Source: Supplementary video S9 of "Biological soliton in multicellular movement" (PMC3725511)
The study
The authors film starved Dictyostelium discoideum amoebae on agar. They use mutants, isolated earlier, that lack chemotaxis and cannot complete development that needs cell aggregation, and ask how these cells behave as a population after their bacterial food runs out.

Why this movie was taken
It gives a closer view of cells in and around a multicellular structure seen in the starved mutant. The strain is KI-5, transformed to express monomeric RFP. Supplementary videos S9 and S10 share one legend, covering phase-contrast and fluorescence recordings; the file order and frames indicate that this is the phase-contrast one, so grey levels and bright halos are optical contrast, not RFP signal. Single panel with black side borders. The image is much darker in the last frame than in the first; the paper does not explain this. About 3 h compressed to 15 s; no clock or scale bar is visible in the frames supplied.

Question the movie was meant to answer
How do individual cells and the multicellular structure move relative to each other over time?

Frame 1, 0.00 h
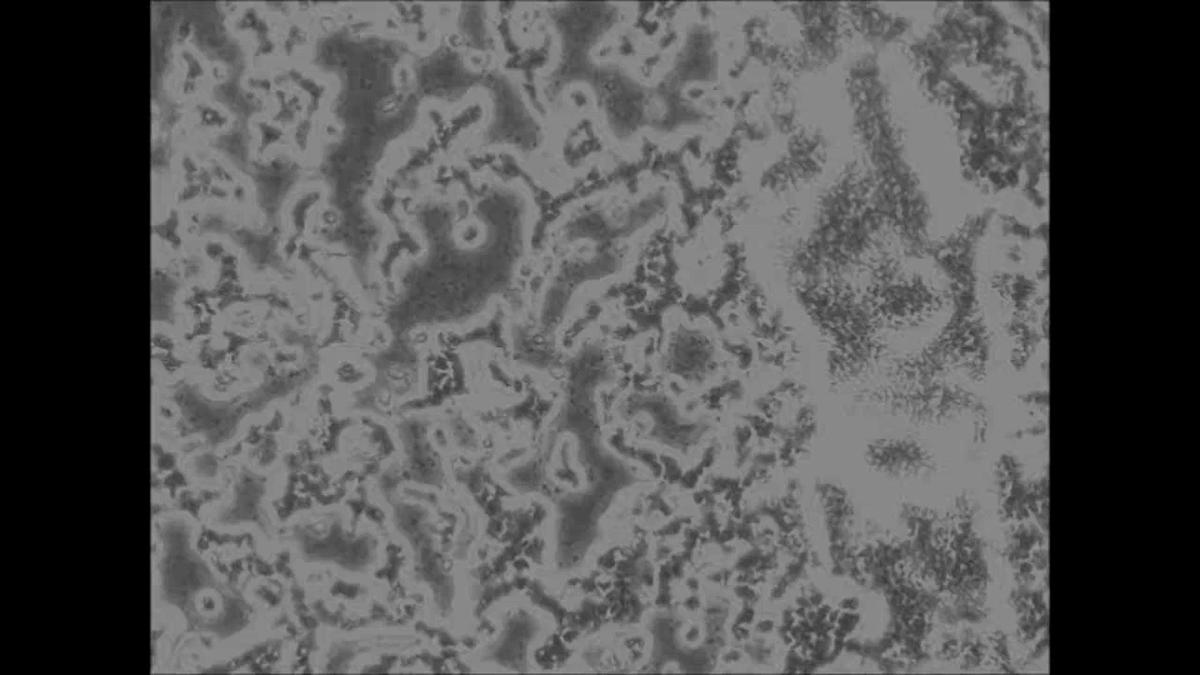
Starved Dictyostelium amoebae normally switch from feeding singly to building a multicellular body. In wild type, cells relay pulses of cAMP, sense them through G-protein-coupled receptors, and crawl up the gradient by actin-driven protrusion at the front and myosin II contraction at the rear. They join into head-to-tail streams held by adhesion proteins, then form a mound, slug and fruiting body. KI-5 lacks chemotaxis, so any order here must arise some other way, perhaps through contact, adhesion and persistent crawling. The experiment asks whether a multicellular structure keeps the same cells as it moves, like a slug, or whether cells join and leave while its form persists.

The starved population is already unevenly distributed. Across much of the field, amoebae lie singly or in small clumps and branching chains, with patches of bare agar between them. On the other side, cells are packed into a large, probably multilayered mass with a tapering extension and a looped flank, and another dense group lies nearby. The broad pale borders are probably phase halo from thick cell layers, so they need not be empty agar. The chains look stream-like, but touching neighbours do not prove guidance, and one frame cannot reveal direction or cell exchange.

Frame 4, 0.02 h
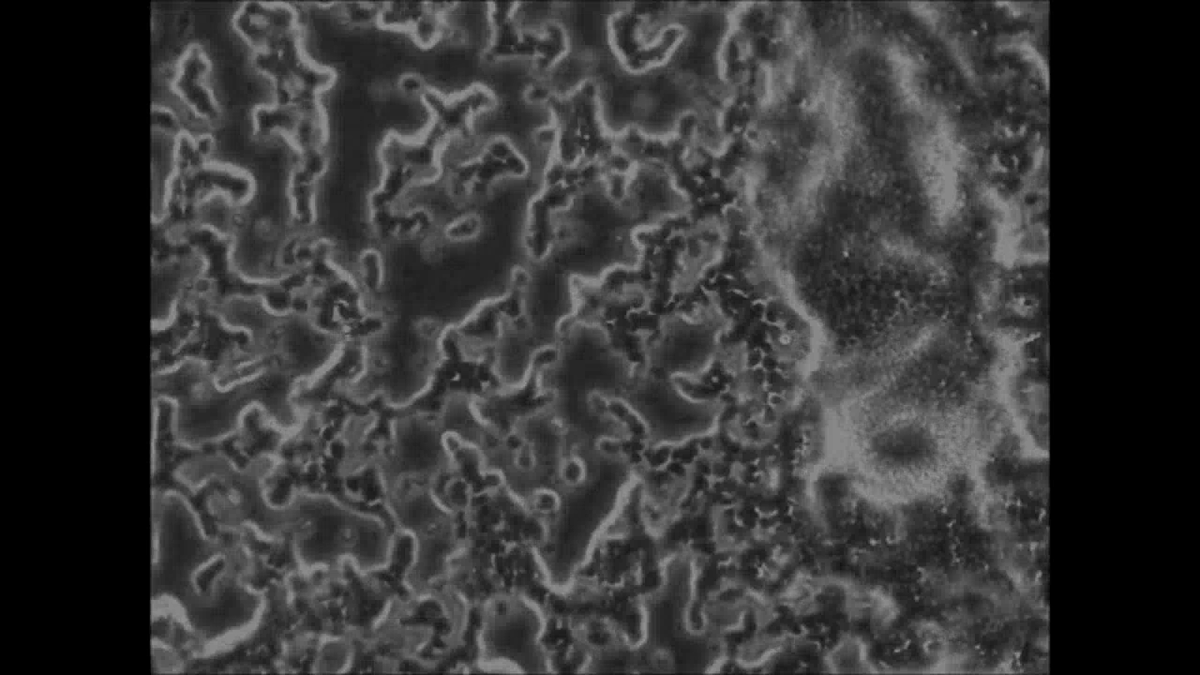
The multicellular body keeps its plan over this first step while the loose amoebae rearrange, but about one minute is too short to show from its outline whether it is travelling. In the matching RFP recording of this field, labelled cells inside the body have already shifted together, away from the loose amoebae, while those outside share no such shift. Many cells in the body therefore probably have a common heading, even though its shape barely changes.

Outside, chains have bent, broken or joined differently around bare agar patches that largely persist, and cells now lie inside the large clearing. Images were taken about once a minute, so the change comes as a jump, and a small shift of the whole field adds to it. KI cells outside bands crawl about 18 µm per minute in other work (PMC7213982), so actin-driven crawling with transient contacts could produce this without chemotaxis.

The altered contrast also reveals fine cellular texture across zones that looked blank within the mass, so the looped flank I described was probably partly halo over a more continuous thick layer. Amoebae pack closely against its edge, but no cell can be followed in or out here.

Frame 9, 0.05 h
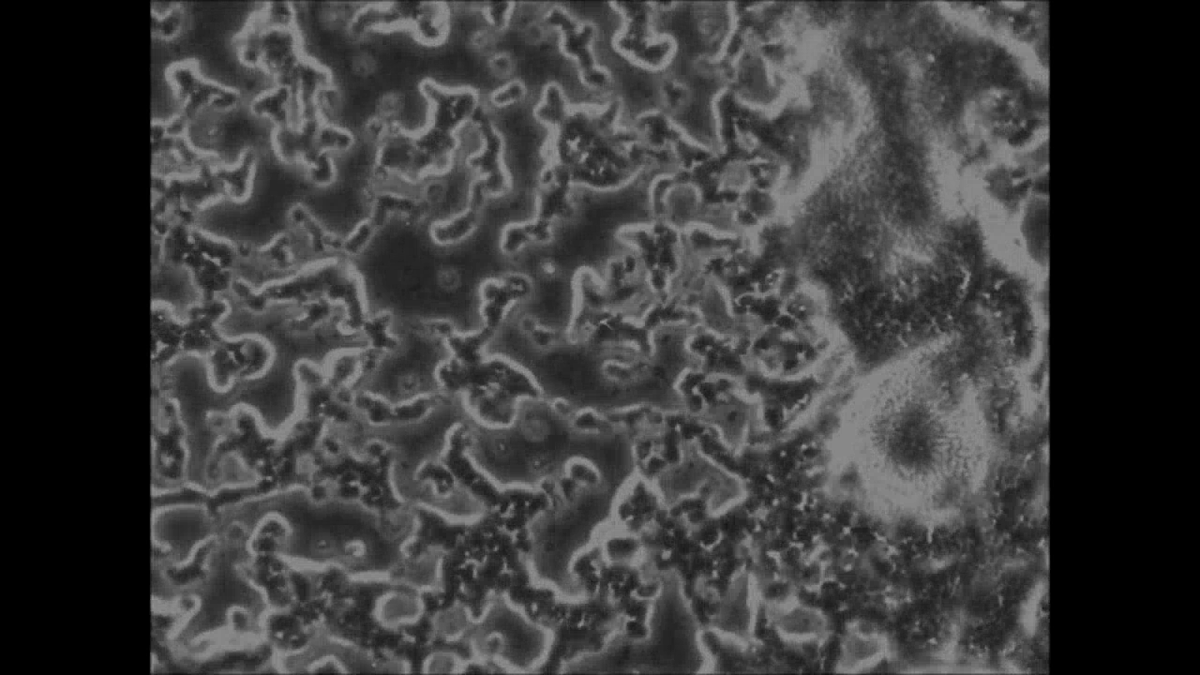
The multicellular body is reshaping and its upper part is starting to move: the flank facing the loose amoebae draws back from them by a few cell lengths. In the matching RFP recording, labelled cells throughout the body keep stepping the same way, while those outside show no common shift, so field drift cannot explain it. The lower part moves less as a shape. Its broad pale region has become a more compact, rounded mass around a dark centre, with fine radial texture. A band where single amoebae can be made out separates it from the tapering part. Cells are probably piled deeply in the pale regions and more thinly in that band, and they seem to pass through the lower pile faster than its outline shifts.

In other strains, mounds tighten through cell-cell adhesion and actomyosin contraction, but cells that share a heading make this look less like a mound than a moving group.

Outside, amoebae keep breaking and remaking chains around the main bare patch, with no obvious shared direction. Cells crowd the body's edges, and some lie in pockets along its flank. That position makes joining or leaving possible, but here no individual can be traced across the boundary.

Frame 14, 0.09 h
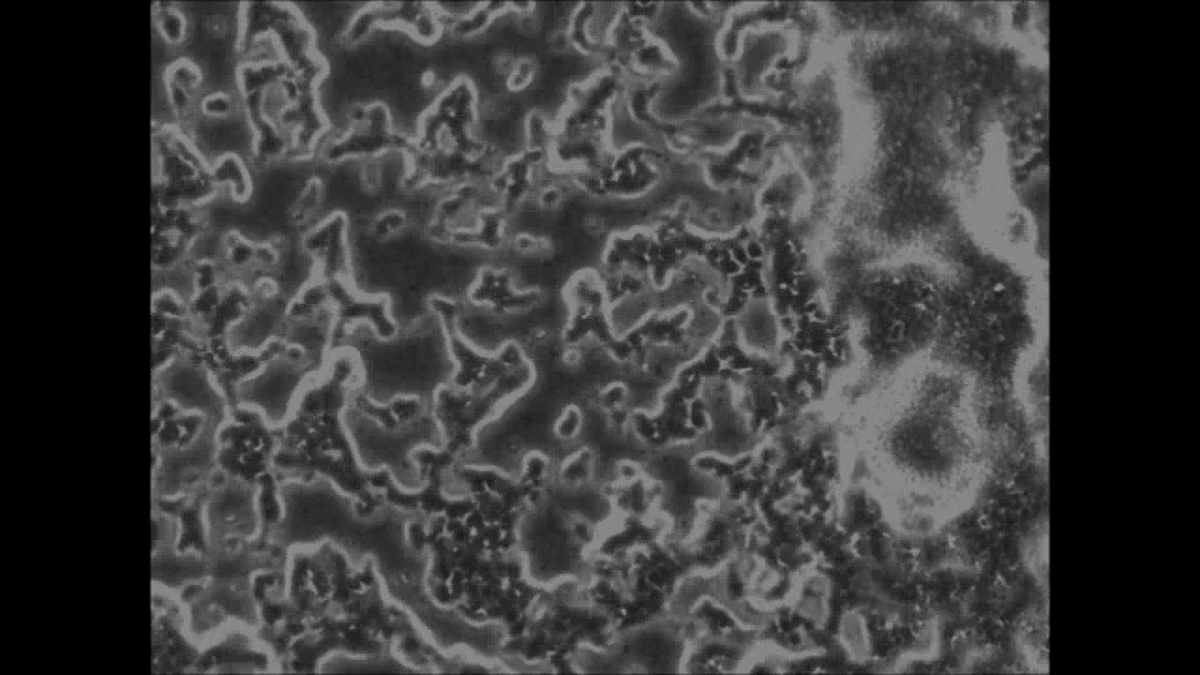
The multicellular body keeps its plan while its upper part goes on withdrawing from the loose amoebae. The upper flank has moved away again by a few cell lengths, whereas the rounded lower mass keeps its dark centre in nearly the same place and its pale surround narrows. The band of resolvable amoebae still separates the two, now bordered by a brighter arc. That persistence makes a real difference in cell depth more likely than a passing focus effect.

In the matching RFP recording, labelled cells in both parts step away from the loose field together. The lower mass therefore probably stands as a shape through which cells pass, like a standing fold in a moving sheet, rather than as a fixed heap of cells.

Outside, the amoebae are becoming more unevenly spread: bare agar has opened into broader, connected lanes, while cells beside the body's flank now form a denser, net-like sheet. Cells shed from the withdrawing flank could supply that sheet, but random crawling with adhesion on contact could also cause the clustering without chemotaxis. Neither source nor crossing can be traced here.

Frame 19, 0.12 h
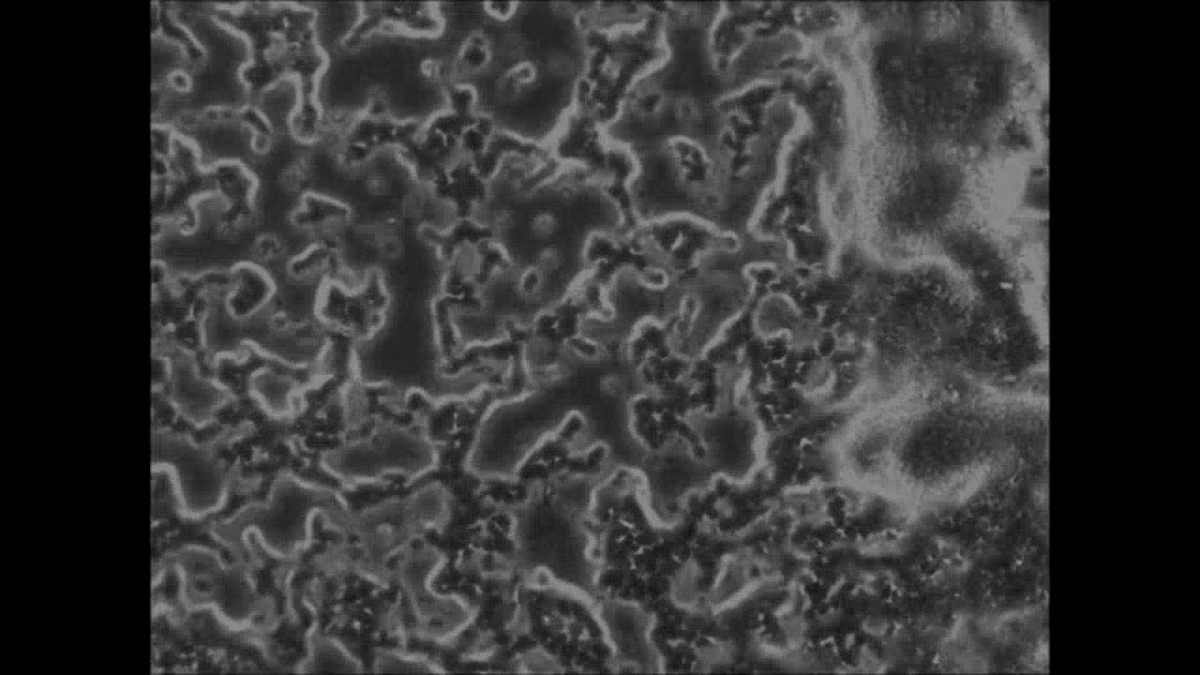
The multicellular body keeps drawing away from the loose amoebae along its upper flank, while its lower mass is remodelled. Over two successive jumps the lower mass loosens, then stretches into a blunt wedge pointing toward the loose amoebae, while its pale rim opens on the opposite side and the dark centre lengthens. The wedge is not an advance: in the matching RFP recording, labelled cells there move the other way, along with the rest of the body. It is probably a passing change in pile depth as cells move on, and it weakens my 0.05 h comparison with a tightening mound further.

Individual amoebae now show where the mass's lower margin lay, so that edge has probably thinned or withdrawn. Cells may have been left behind there or moved in from outside; none can be followed here.

Outside, the net-like sheet beside the flank has broken up around new bare patches, while other chains have joined into longer links. The clustering I noted at 0.09 h was therefore transient, as expected if contacts keep forming and failing.

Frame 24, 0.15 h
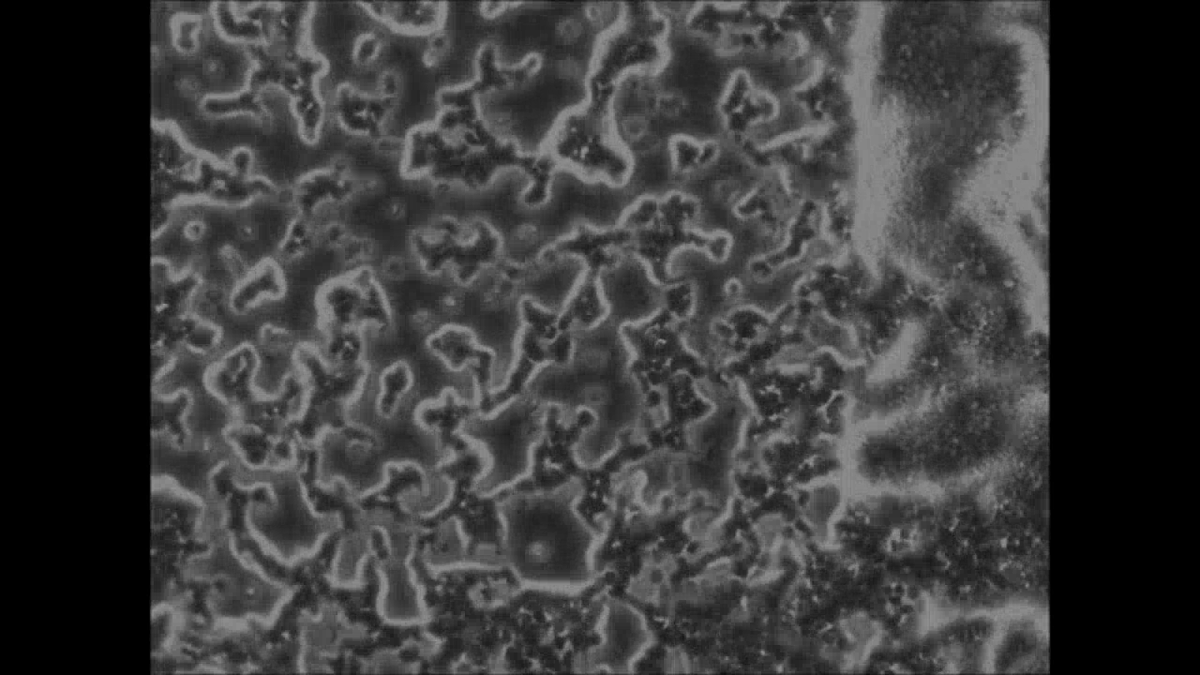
The multicellular body keeps travelling away from the loose amoebae: the rear flank of its upper part has withdrawn steadily, by about a tenth of the field's width since 0.02 h. The lower mass still lags as a shape. The wedge noted at 0.12 h does not push on; over two jumps its tip becomes a steep, blunt end, its pale rim thins, and its dark interior widens almost to that end, while its outer limit hardly moves. Labelled cells in the matching RFP recording advance through both parts at a similar pace, so this probably reflects respreading within a moving layer, as crawling cells change its depth. The bright arc bordering the thin band has dissolved, so it was less lasting than the band itself. A new pale-rimmed region, probably piled cells, is appearing beyond the body's lower side.

Outside, amoebae have filled or bridged much of the large clearing and gathered into more separate islands. Chains and islands now occupy ground beside the upper flank that the body covered earlier, as shedding at its rear would produce, though cells could also have crawled in.

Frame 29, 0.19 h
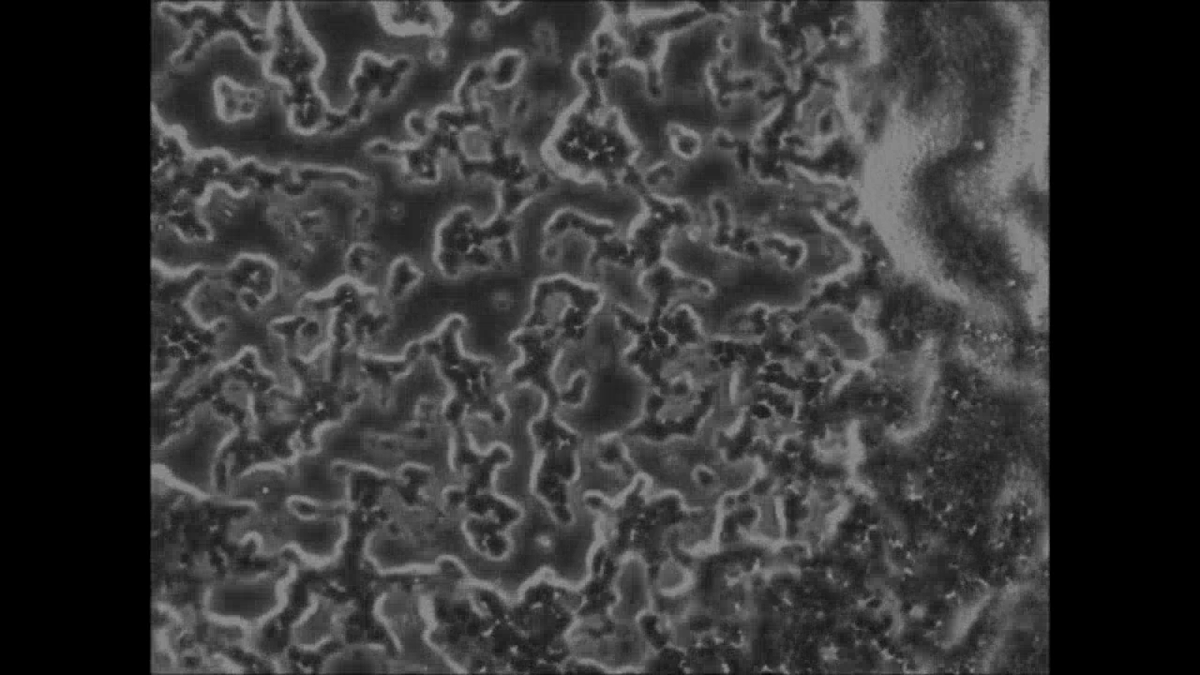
The rear of the travelling body is now passing its lower part, which thins from a pile to a carpet of cells. Over two jumps, the blunt-ended mass first breaks up along its pale rims, then gives way to a broad carpet in which single amoebae can be made out. The upper part keeps a strong halo and its rear flank moves on in the same direction as before, so a focus change is unlikely. Labelled cells in the RFP recording continue to advance through the region, so the pile is probably being left by its cells as they move on, with some dropping out behind, rather than simply collapsing. The pale-rimmed region below has also largely faded, so that pile was short-lived.

The upper part is bending: its dark interior now curves, and its lower flank slants away from the loose amoebae. A thick part that is still moving beside one that has thinned could give this shape.

Outside, amoebae keep remaking chains without shared direction. The contrast suggests that cells hold a heading inside the dense body and lose it outside, though exchange across its edge is not resolved here.

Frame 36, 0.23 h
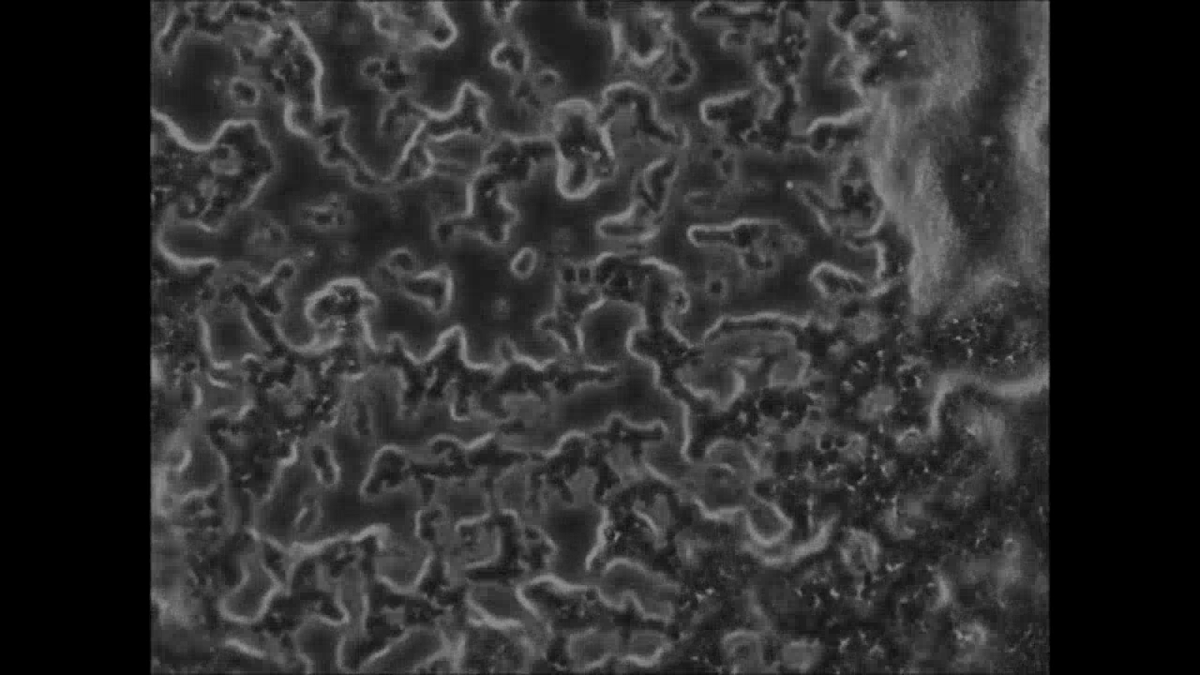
The thick upper part keeps moving away from the loose amoebae while its shape changes, so the bend I described at 0.19 h was a passing form and not a turn. Over three jumps its curved dark interior becomes broader and more upright, the rear flank facing the loose amoebae withdraws again, and the slanting lower flank is recut into a blunt end. The pale rim turns thinner and streaky, as if the steep edge is becoming shallower. Cells are probably respreading within a pile that travels as a whole, because labelled cells in the RFP recording step together along the same heading. Overall dimming could exaggerate the fainter rim, but not the changed outline or position.

The thinned part stays a carpet of resolvable amoebae, now reaching under the blunt end, which supports real thinning there. A new bright border has formed farther along the carpet, perhaps where cells are piling again. Outside, amoebae join into longer chains around wider bare agar. Cells may have been left by the retreating flank, but none can be followed across it here.

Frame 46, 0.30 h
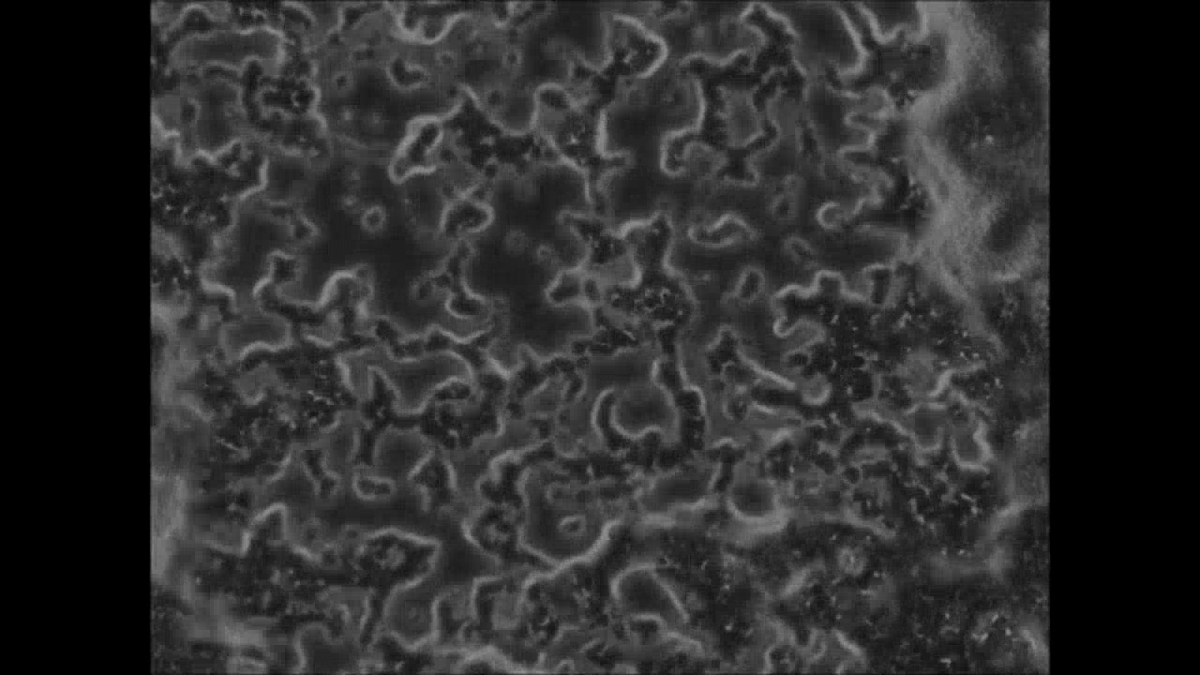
A second dense group is entering the field just as the first one leaves. From about 0.25 h a thick pale front appears along the side opposite the first body, lowest first, and by 0.30 h it has crept inward over loose amoebae. It moves in the same direction as the first body, so dense groups probably follow one another here.

The first body's rear flank keeps receding, so it is still travelling on. Meanwhile a pale bridge grows across its dark interior, leaving a small lower pocket, and its blunt end frays into a slanting streak. Cells are probably being redistributed between thick and thin zones by crawling and adhesion while the whole moves.

Amoebae in chains now occupy ground the first body's pale rim covered. They may have been shed as it moved on or crawled in from outside; none can be traced here. In the carpet, the bright border I suggested might be new piling has broken up, so it was transient. Outside, chains keep reconnecting, though the broad central clearing largely persists.

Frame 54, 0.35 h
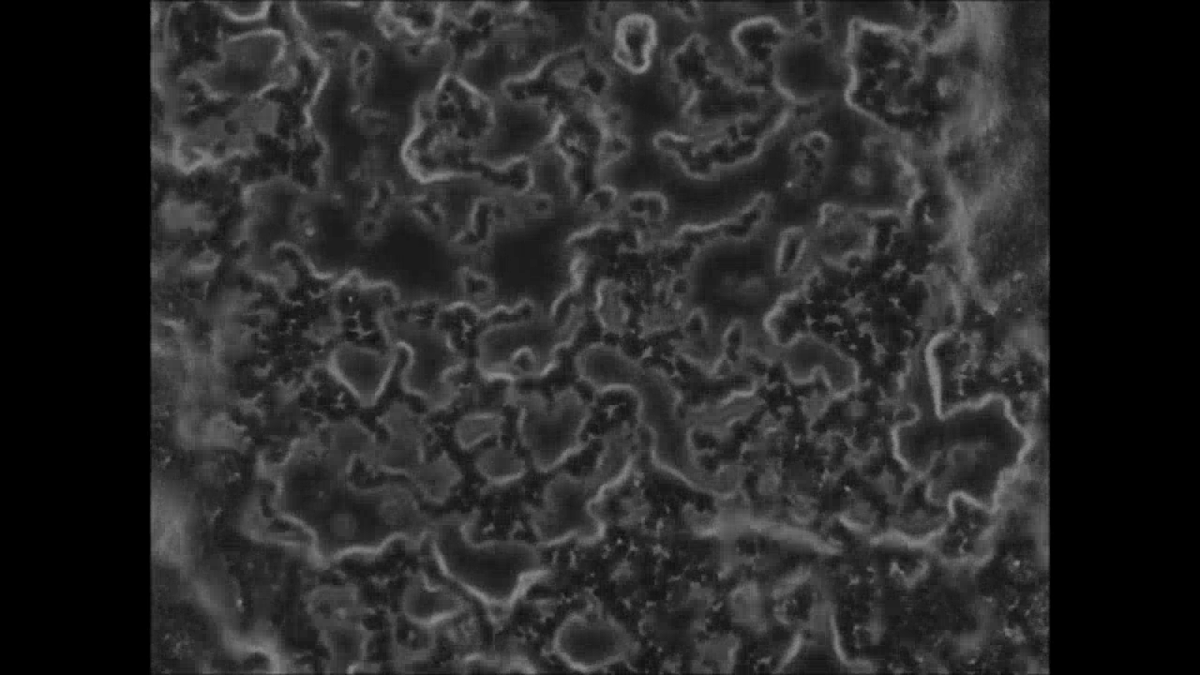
The second dense group is advancing into the field behind a diffuse pale front, while the first one withdraws on the far side in the same direction. The newcomer leads at its lower end, and finely textured, tightly packed cells begin to replace the resolvable amoebae along its entry edge. With both groups on one heading and loose chains between them showing no common shift, field drift cannot explain the movement.

The carpet left by the first group is tearing open, so its amoebae have gone from a pile to a thin sheet to exposed agar. Small gaps enlarge and merge over successive jumps into one lobed clearing with a sharp cell border. Cells are probably crawling aside and staying stuck to neighbours, so the sheet gathers around the hole. This supports real thinning at 0.19 h, since a focus change would not produce a growing hole. A similar merging of gaps opens a broad clearing among the chains.

The first group's pale flank narrows, and the slanting streak at its lower end shrinks, then breaks up into ground where single amoebae can be made out. A dense patch of cells lies just outside that retreating edge, where shed cells would be expected, but incoming cells could also form it.

